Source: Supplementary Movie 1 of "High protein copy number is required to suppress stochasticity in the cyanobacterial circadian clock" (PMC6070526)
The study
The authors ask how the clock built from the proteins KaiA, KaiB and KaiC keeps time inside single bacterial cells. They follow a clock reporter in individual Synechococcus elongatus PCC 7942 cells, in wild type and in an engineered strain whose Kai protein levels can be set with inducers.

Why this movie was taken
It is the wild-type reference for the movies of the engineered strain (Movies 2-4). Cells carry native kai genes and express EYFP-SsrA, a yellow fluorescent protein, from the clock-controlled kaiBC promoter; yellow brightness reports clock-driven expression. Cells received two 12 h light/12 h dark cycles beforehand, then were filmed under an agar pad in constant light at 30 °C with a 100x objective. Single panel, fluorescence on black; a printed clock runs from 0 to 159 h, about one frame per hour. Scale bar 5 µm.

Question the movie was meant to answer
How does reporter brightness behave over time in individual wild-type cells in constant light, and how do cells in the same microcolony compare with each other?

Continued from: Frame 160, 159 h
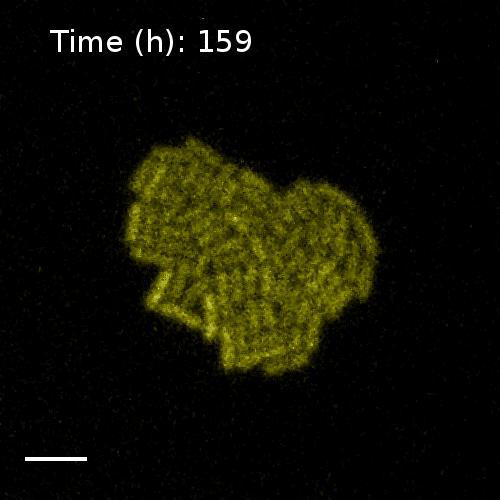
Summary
Each Synechococcus cell carries a Kai oscillator. From earlier work, KaiC phosphorylation cycles daily and, through SasA, CikA and RpaA, sets kaiBC transcription. Here that promoter makes EYFP-SsrA, which proteolysis and growth remove, so brightness follows recent promoter activity with a lag.

In constant light, one founder is bright at 0-3 h, dim near 17 h and bright again at 27-30 h, before any visible division. Later maxima come near 53, 77, 101-102, 126 and 150 h, with minima near 41, 65, 89, 114 and 139 h. Both series give a period of about 24.4 h.

The founder hardly grows for about 10 h, then the colony doubles in area roughly once a day. Two cells are visible by 43 h, four by 67 h, ten by 95 h, 18-20 by 122 h and roughly four dozen by 148 h. Reporter brightness climbs during growth, so synthesis must rise; on falls, reduced synthesis and proteolysis probably add to dilution. Daughters probably inherit Kai proteins at a shared phase, so septation does not reset the clock. Growth also buckles and repacks the rows.

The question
The movie answers the first part clearly: reporter brightness oscillates about once a day through six full cycles without damping. Maxima stay within about 20% of one another and the last is the highest. The founder shows the rhythm at 0, 17, 27-30 and 40 h; the colony shows it at 101-102, 114, 126, 139, 150 and 159 h.

The comparison between cells is partly answered. Relatives rise and fall nearly together: sisters peak within half an hour at 53 h and four cousins within about an hour at 77 h. From the fifth cycle, cells along one long edge run 1.5-2 h late on both rise and fall, in three successive cycles (94-109, 118-136 and 142-159 h), and two of them reach 4-5 h by the end. Crowding and blur prevent tracking every lineage. One microcolony cannot separate inherited phase from weak coupling or show how typical this is.

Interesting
1. The late edge is dim on each rise and bright on each fall, which a delay produces and a higher expression level does not. The opposite edge keeps time with the interior or slightly ahead of it, so position at the margin is an unlikely cause; phase drift in an ancestor, kept by its descendants, is more likely. The delay is well supported, its heritability less so because descent was not tracked. Lineage tracking with phase fitting, using cells grown in separate channels, would test both inheritance and coupling.

2. Divisions seem to resume some 5-9 h after a maximum (62-63, 83-85, 107-110 and 133-134 h), and some follow on the next rise (93-95 and 118-120 h); none is evident around the 101-102 h maximum or just after it. Earlier work found fewer divisions in early subjective night (PMC6275512), which this would fit. Daily growth and hidden septa could give a similar pattern in one colony, so confidence is low to moderate. Changing light intensity to alter growth rate, with a membrane or FtsZ marker, would test it.

3. The founder takes about 43 h to divide, whereas one pair of its descendants divides after only 10-12 h. The founder's growth stall and small starting size probably explain its delay, since it divides at about 6.4 µm, close to the 5-6 µm of the next two generations. The short cycles may reflect birth in subjective night, as earlier work describes (PMC6275512). Measuring birth time, birth length and division length in many lineages would test this.

